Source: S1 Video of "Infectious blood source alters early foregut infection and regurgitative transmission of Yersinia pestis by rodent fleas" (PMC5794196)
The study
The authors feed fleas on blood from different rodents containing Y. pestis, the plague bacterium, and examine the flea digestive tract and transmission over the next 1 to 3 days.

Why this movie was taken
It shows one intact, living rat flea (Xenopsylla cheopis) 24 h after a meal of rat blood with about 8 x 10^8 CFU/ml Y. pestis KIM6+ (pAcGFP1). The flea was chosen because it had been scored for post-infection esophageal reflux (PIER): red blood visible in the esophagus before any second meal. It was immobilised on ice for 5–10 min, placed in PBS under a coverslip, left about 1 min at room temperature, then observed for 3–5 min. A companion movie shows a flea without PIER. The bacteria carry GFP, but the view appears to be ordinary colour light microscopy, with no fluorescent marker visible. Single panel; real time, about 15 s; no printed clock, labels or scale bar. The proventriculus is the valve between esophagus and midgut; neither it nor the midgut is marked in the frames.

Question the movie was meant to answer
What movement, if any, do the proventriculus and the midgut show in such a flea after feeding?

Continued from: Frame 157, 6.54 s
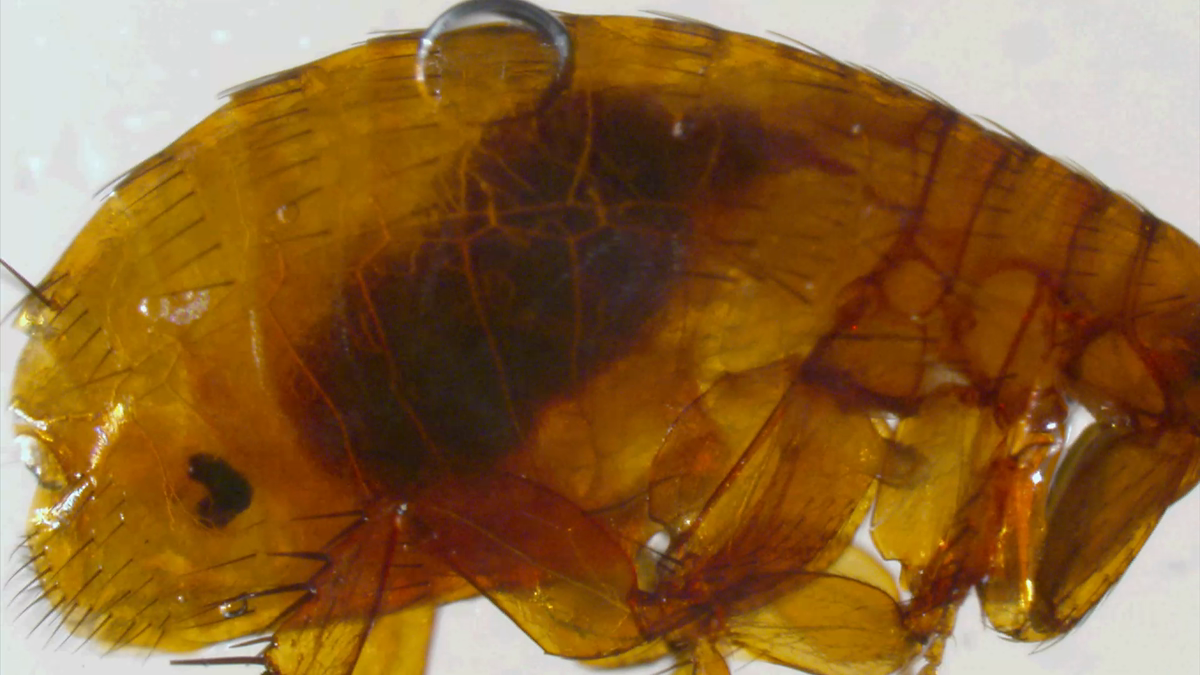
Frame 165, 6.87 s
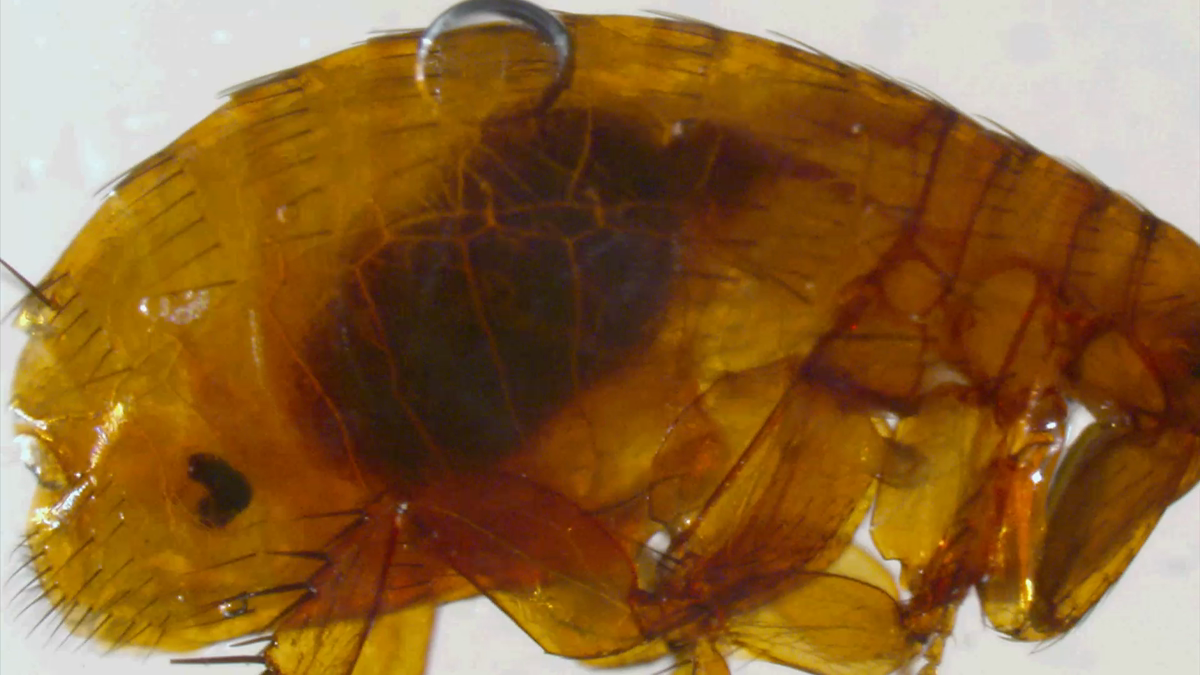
The midgut now gathers the meal into its middle segment as its rear end contracts fully. The narrowing at mid-sac does not travel; by about 6.7 s its ventral indentation is nearly gone and the middle swells dorsally too. The rear end is drawn in most at about 6.75 s, while the front lobe's top sinks steeply. Muscle at the rear is probably squeezing blood forward into a relaxing middle, and the front lobe gives way at the same time. The same rear contraction and gathering happened at about 0.6 s, so this is a second round of one sequence, some six seconds later.

From about 6.6 s the forward extension swings ventrally, and the notch between it and the front lobe opens. The shallow notch was there before; it deepens because the tube drops away. The tube's part beyond the crossing trachea appears as a separate dark piece only because the trachea lies in front.

This movement belongs to the whole front of the gut and is slow. It does not show the valve opening or beating, nor fresh reflux.

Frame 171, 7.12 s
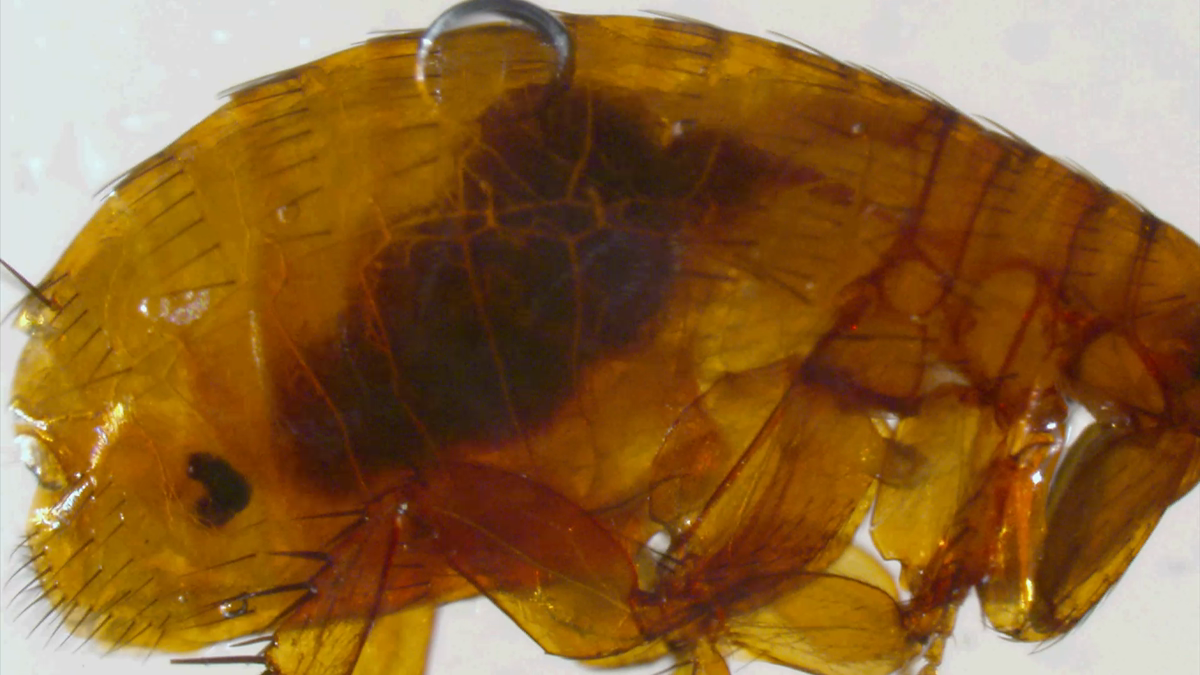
The forward extension reaches the low point of its second ventral swing at about 7.1 s, displaced by about its own width, some six seconds after the first. As before, the front lobe rises toward the back at the same time, so the notch between them becomes a deep cleft. The repeat of rear contraction, gathering and swing suggests a linked sequence rather than a chance tug, although what pulls the tube is not visible.

The gathered meal now leaves the middle both ways within about a quarter of a second. The rear end reopens from about 6.96 s, spreading backward and darkening, and the front lobe fills and rises. The ventral wall draws in above the hind leg and the dorsal wall sinks behind the shoulder. Circular muscle is probably tightening around the middle while both ends relax, and one squeeze again splits the meal.

The tube stays continuous behind the crossing trachea and makes one slow movement, unlike the twice-a-second pulsing at this site in a companion flea without reflux. Neither valve beating nor fresh reflux is evident.

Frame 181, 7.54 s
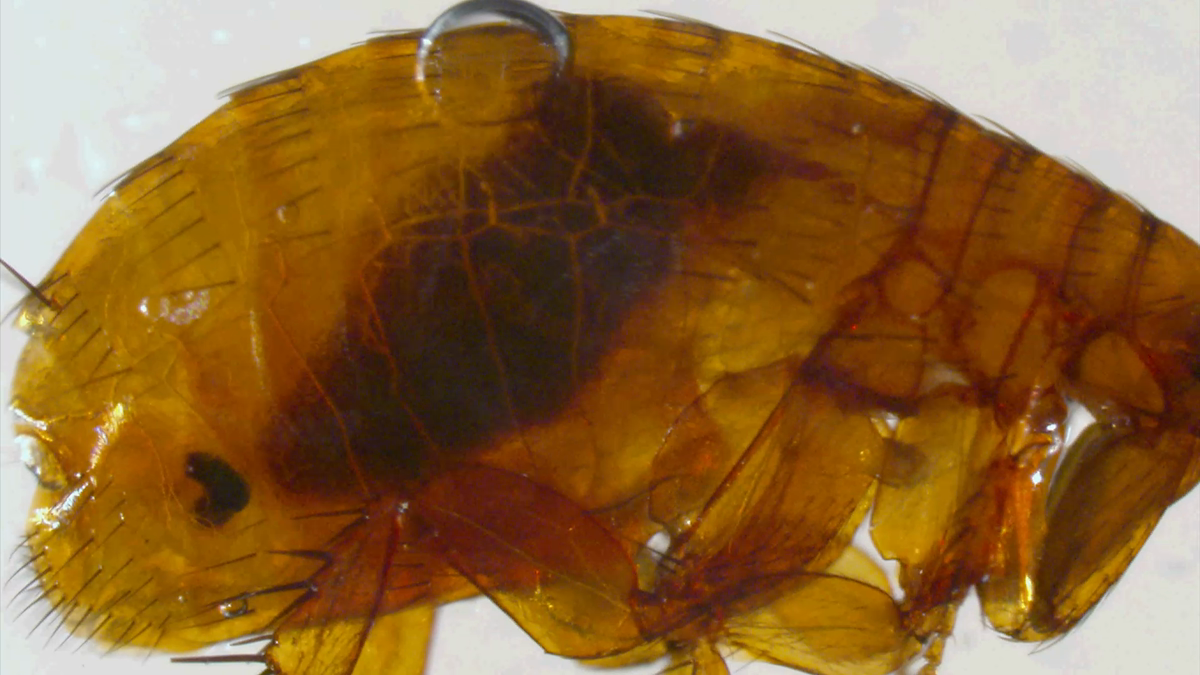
The midgut launches a fourth forward constriction while its rear end finishes filling. The dent appears at the rear of the front lobe's shoulder at about 7.1 s and advances through it by 7.5 s, leaving fine tracheal branches over clear tissue. The ventral wall draws in at the same level slightly later. Behind the dent, the rear lobe bulges to its fullest at about 7.3 s, with the wall pinched just ahead of it. Circular muscle contraction is therefore probably spreading both ways from the middle, sending part of the meal forward and part rearward, as in the split at about 2.3 to 2.9 s.

This ring passes the shoulder about 2.5 s after the last one. The forward waves thus continue after the gathering, a little more slowly.

The forward extension begins swinging back toward the dorsal side. Its base stays dark behind the notch, which becomes shallower as the tube rises. The wave may raise pressure at the base, but neither valve beating nor fresh reflux is shown.

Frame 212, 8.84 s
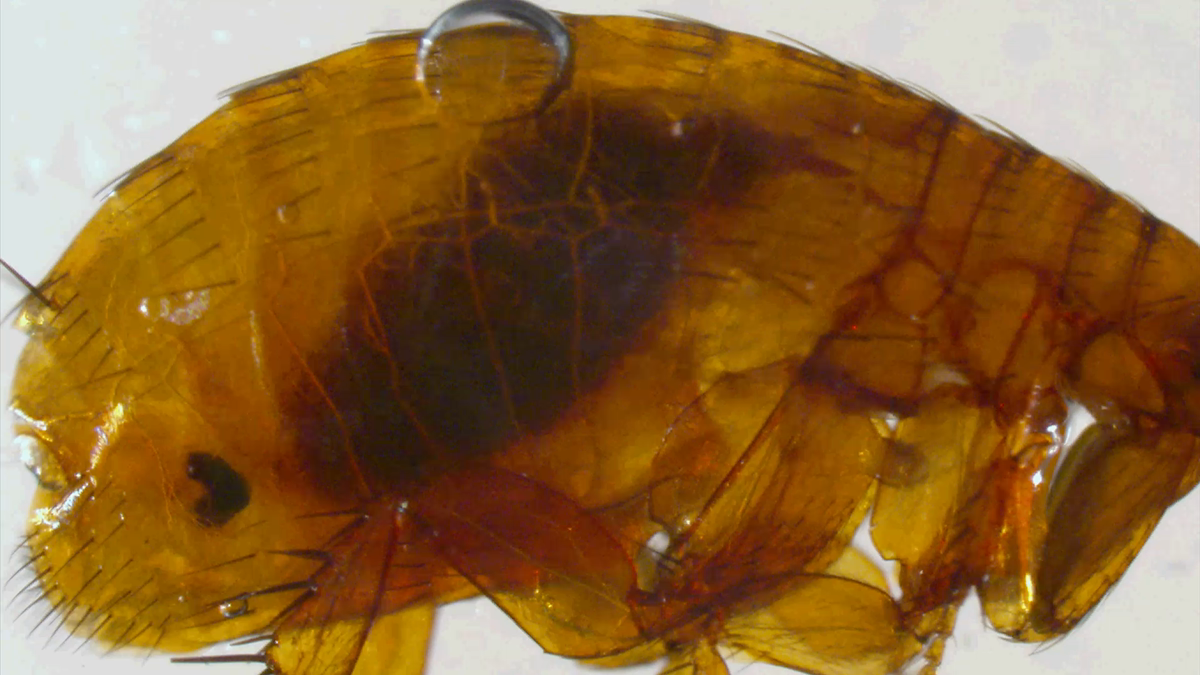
The fourth constriction runs through the front lobe and ends at its front by about 8.3 s, and the midgut then quietens. As the ring advances, the lobe's high top sinks and blood spreads back under the nearly stationary tracheae, refilling the shoulder behind it. The rear end draws in and pales, so the refill probably comes partly from there. After about 8.5 s both margins change little and the ventral wall rounds out, as expected when the muscle relaxes and the meal settles evenly.

The notch between front lobe and extension base becomes shallow as the lobe flattens but remains visible, so it may mark a lasting junction whose depth depends on how the two parts lie.

The forward extension returns to an intermediate position by about 8.4 s, and the dark line up to the crossing trachea is distinct again. Since the whole tube moved, this is a change of position rather than proof of filling. It holds still through the end of the interval, without valve beating or fresh reflux.

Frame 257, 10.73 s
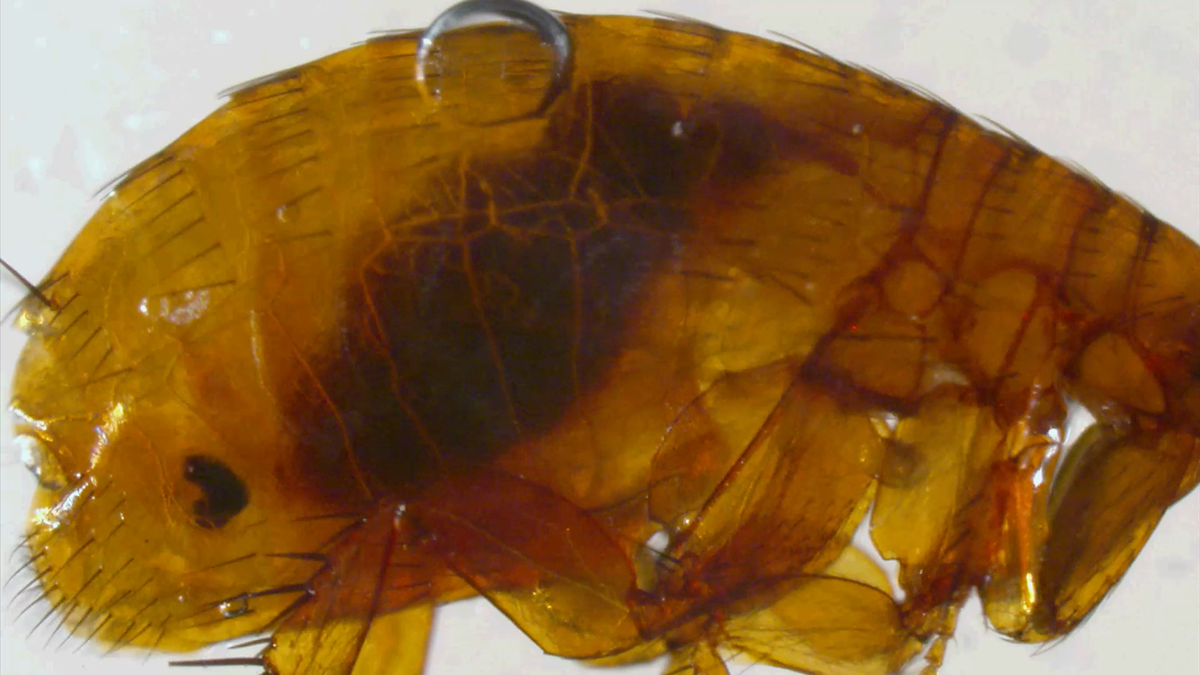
The midgut stays quiet until about 10.2 s, then sends a fifth constriction forward. During the quiet spell the lobes and the forward extension hardly move. The new ring starts farther forward than the earlier ones, at the front lobe's dorsal-rear shoulder: the dorsal edge recedes from about 10.3 s, the facing ventral wall draws in almost together, and both indentations move toward the head through 10.7 s, leaving clear tissue under the fine tracheae. Circular muscle is again probably contracting in sequence, as in reverse peristalsis. The wait of about three seconds since the last wave shows that the repeats are not strictly timed.

Some of the meal probably goes forward, because the base of the forward extension swells and rises toward the back as the ring closes on the lobe. It does so without the lobe-and-tube swing seen at about 1.0 and 7.1 s, so filling is a better explanation here than tilt alone.

The shallow notch behind the base persists. The line beyond the crossing trachea does not pulse or lengthen, so neither valve beating nor fresh reflux is established.

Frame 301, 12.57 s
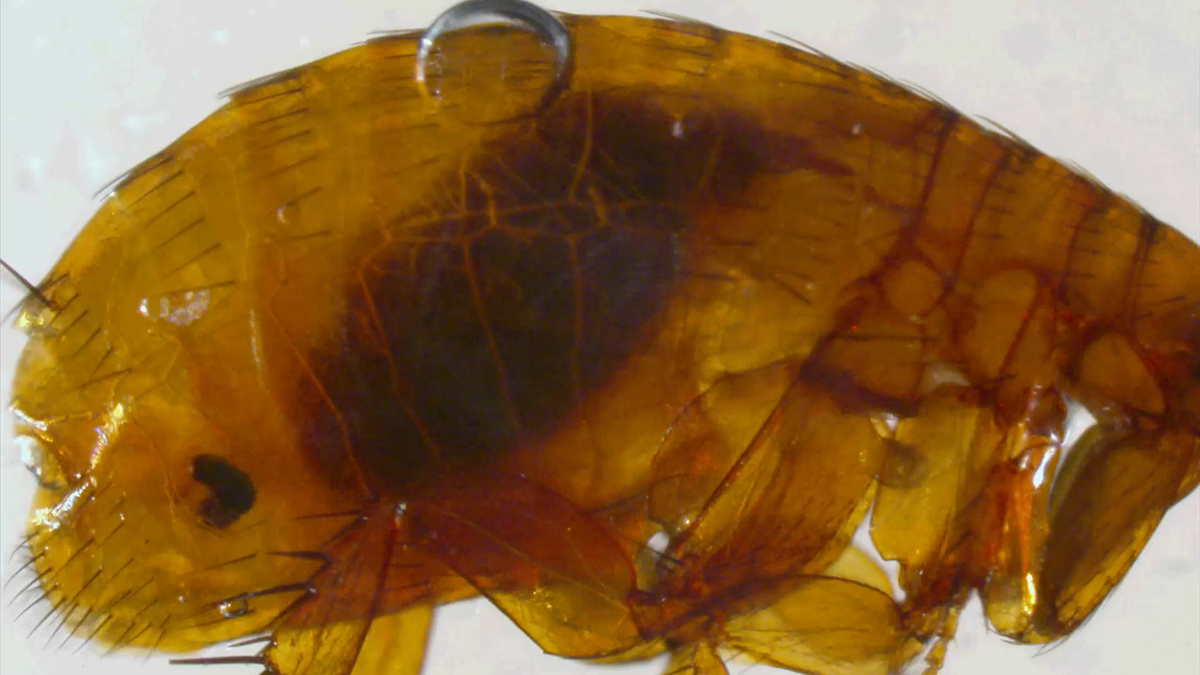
The fifth constriction leaves the front of the midgut by about 11.3 s, and the sac enters another quiet spell. By then the front lobe's high top has sunk, blood has spread back beneath the nearly stationary tracheae, and the ventral wall behind the lobe has swollen outward. The meal probably flows back as the muscle behind the ring relaxes. The base of the forward extension, fullest while the ring squeezed the lobe, subsides after 11.3 s, which suggests that blood pressed into it returned to the midgut or that the base settled ventrally.

Between about 11.2 and 12.0 s the spermatheca moves toward the midgut by roughly a tenth of its own length, farther than in its two earlier shifts. Those accompanied contraction of the midgut's rear end, but this one comes before it, so the reproductive tract or hindgut may be moving on its own; the outer body stays in place. Only at the end, from about 12.4 s, does the rear end of the midgut begin to draw in.

Neither rhythmic valve beating nor fresh reflux is demonstrated.

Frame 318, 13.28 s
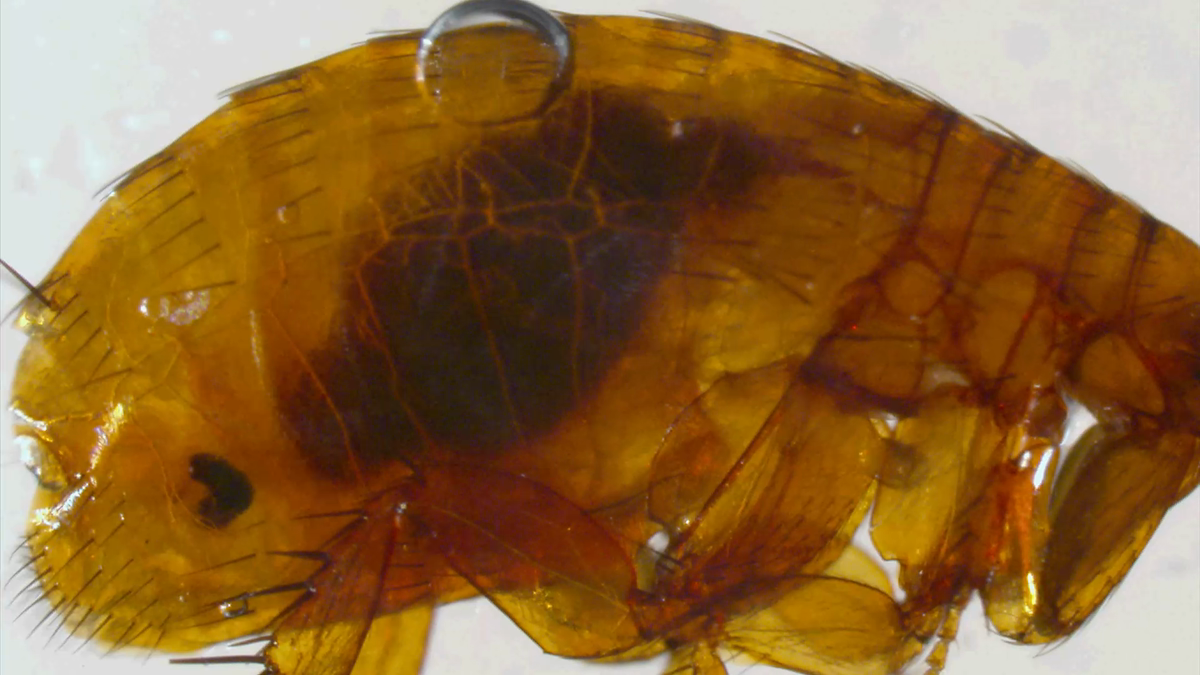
The midgut repeats its gathering sequence for the third time. The rear end draws in fully by about 13.05 s, and the middle rounds out dorsally and ventrally as it receives the meal. The same rear contraction came at about 0.6 and 6.75 s, so it returns roughly every six seconds. From about 12.75 s a further ring also narrows the front lobe's shoulder and the ventral wall opposite, leaving its fine tracheae clearer; this is probably a sixth forward constriction, squeezing at the same time as the rear end.

Within the last eighth of a second the pattern reverses. A dorsal-rear dent forms, the ventral wall lifts away from the hind leg base, and the rear lobe spreads backward and darkens. Circular muscle is probably tightening around the middle as the rear end relaxes.

The forward extension has just begun another ventral swing, in the same place in the sequence as before, and its notch with the front lobe starts to deepen. The spermatheca moves partway back. Neither valve beating nor fresh reflux is shown.

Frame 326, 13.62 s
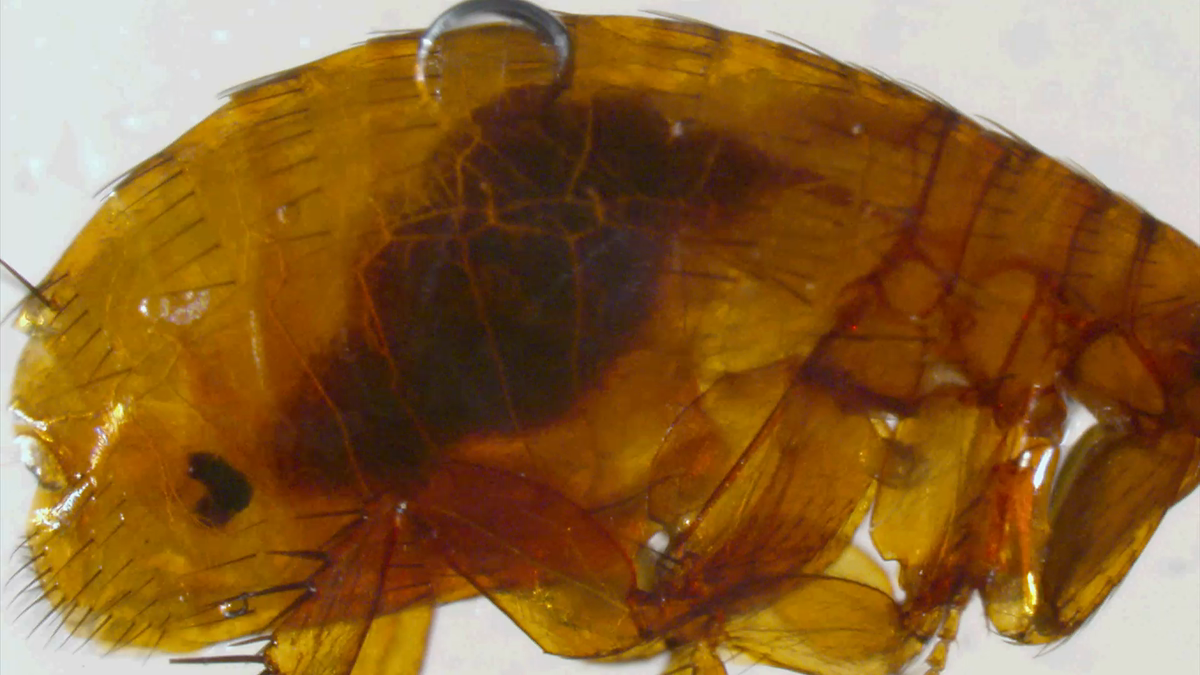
The midgut squeezes its middle segment and splits the meal both ways, while the forward extension makes most of its third ventral swing. The ventral wall draws steadily inward, opening a widening gap above the hind leg base, and the rear lobe stretches backward into a slanting lobe. From about 13.4 s blood also spreads dorsally and backward through the front lobe's shoulder, replacing the ring that had narrowed it. Its lower edge, beneath the fine tracheae, fills less. Ventral circular muscle is probably tightening while both ends relax.

This repeats the events at about 7.1 s: rear contraction, gathering, a two-way release, a rising front lobe and a dropping extension. The order has now been seen three times, so it looks like an organised cycle, with back-and-forth mixing as its result.

The extension moves as a whole behind the crossing trachea, so the separate dark piece that appears beyond it is the same tube sliding into view, not blood ejected forward. Neither valve beating nor fresh reflux is demonstrated.

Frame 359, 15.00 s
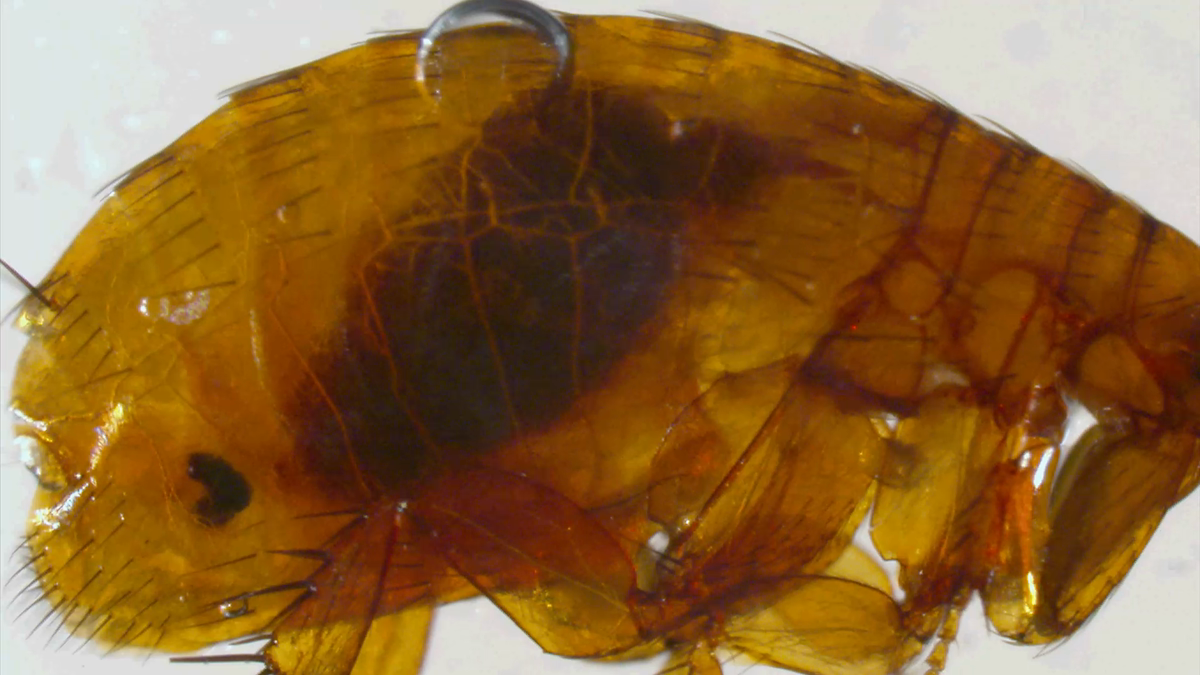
The midgut ends the movie settling after its third cycle. By about 14.1 s the rear tip has partly drawn in and the ventral wall has swelled down to the hind leg base, closing the gap left by the squeeze. The front lobe stays high; its shoulder only recedes slowly, exposing more of the fine tracheae by 15 s, so no new travelling ring is clear. Muscle around the middle has probably relaxed, letting the meal even out.

The forward extension reaches the low point of its third swing at about 13.9 s, nearly seven seconds after the second, then rises slowly. It has not fully returned by 15 s, and the notch behind it is still deep. The broader look of its base at the end fits this return better than filling.

Across 15 s the midgut shows recurring constrictions that mostly travel forward, and a slower cycle of rear contraction followed by an extension swing. Both could press infected blood against the presumed valve, though much of the meal flows back. Rhythmic beating of the proventriculus and fresh reflux are not seen. A still or obstructed valve, or one hidden by cuticle and dark contents, would all fit.

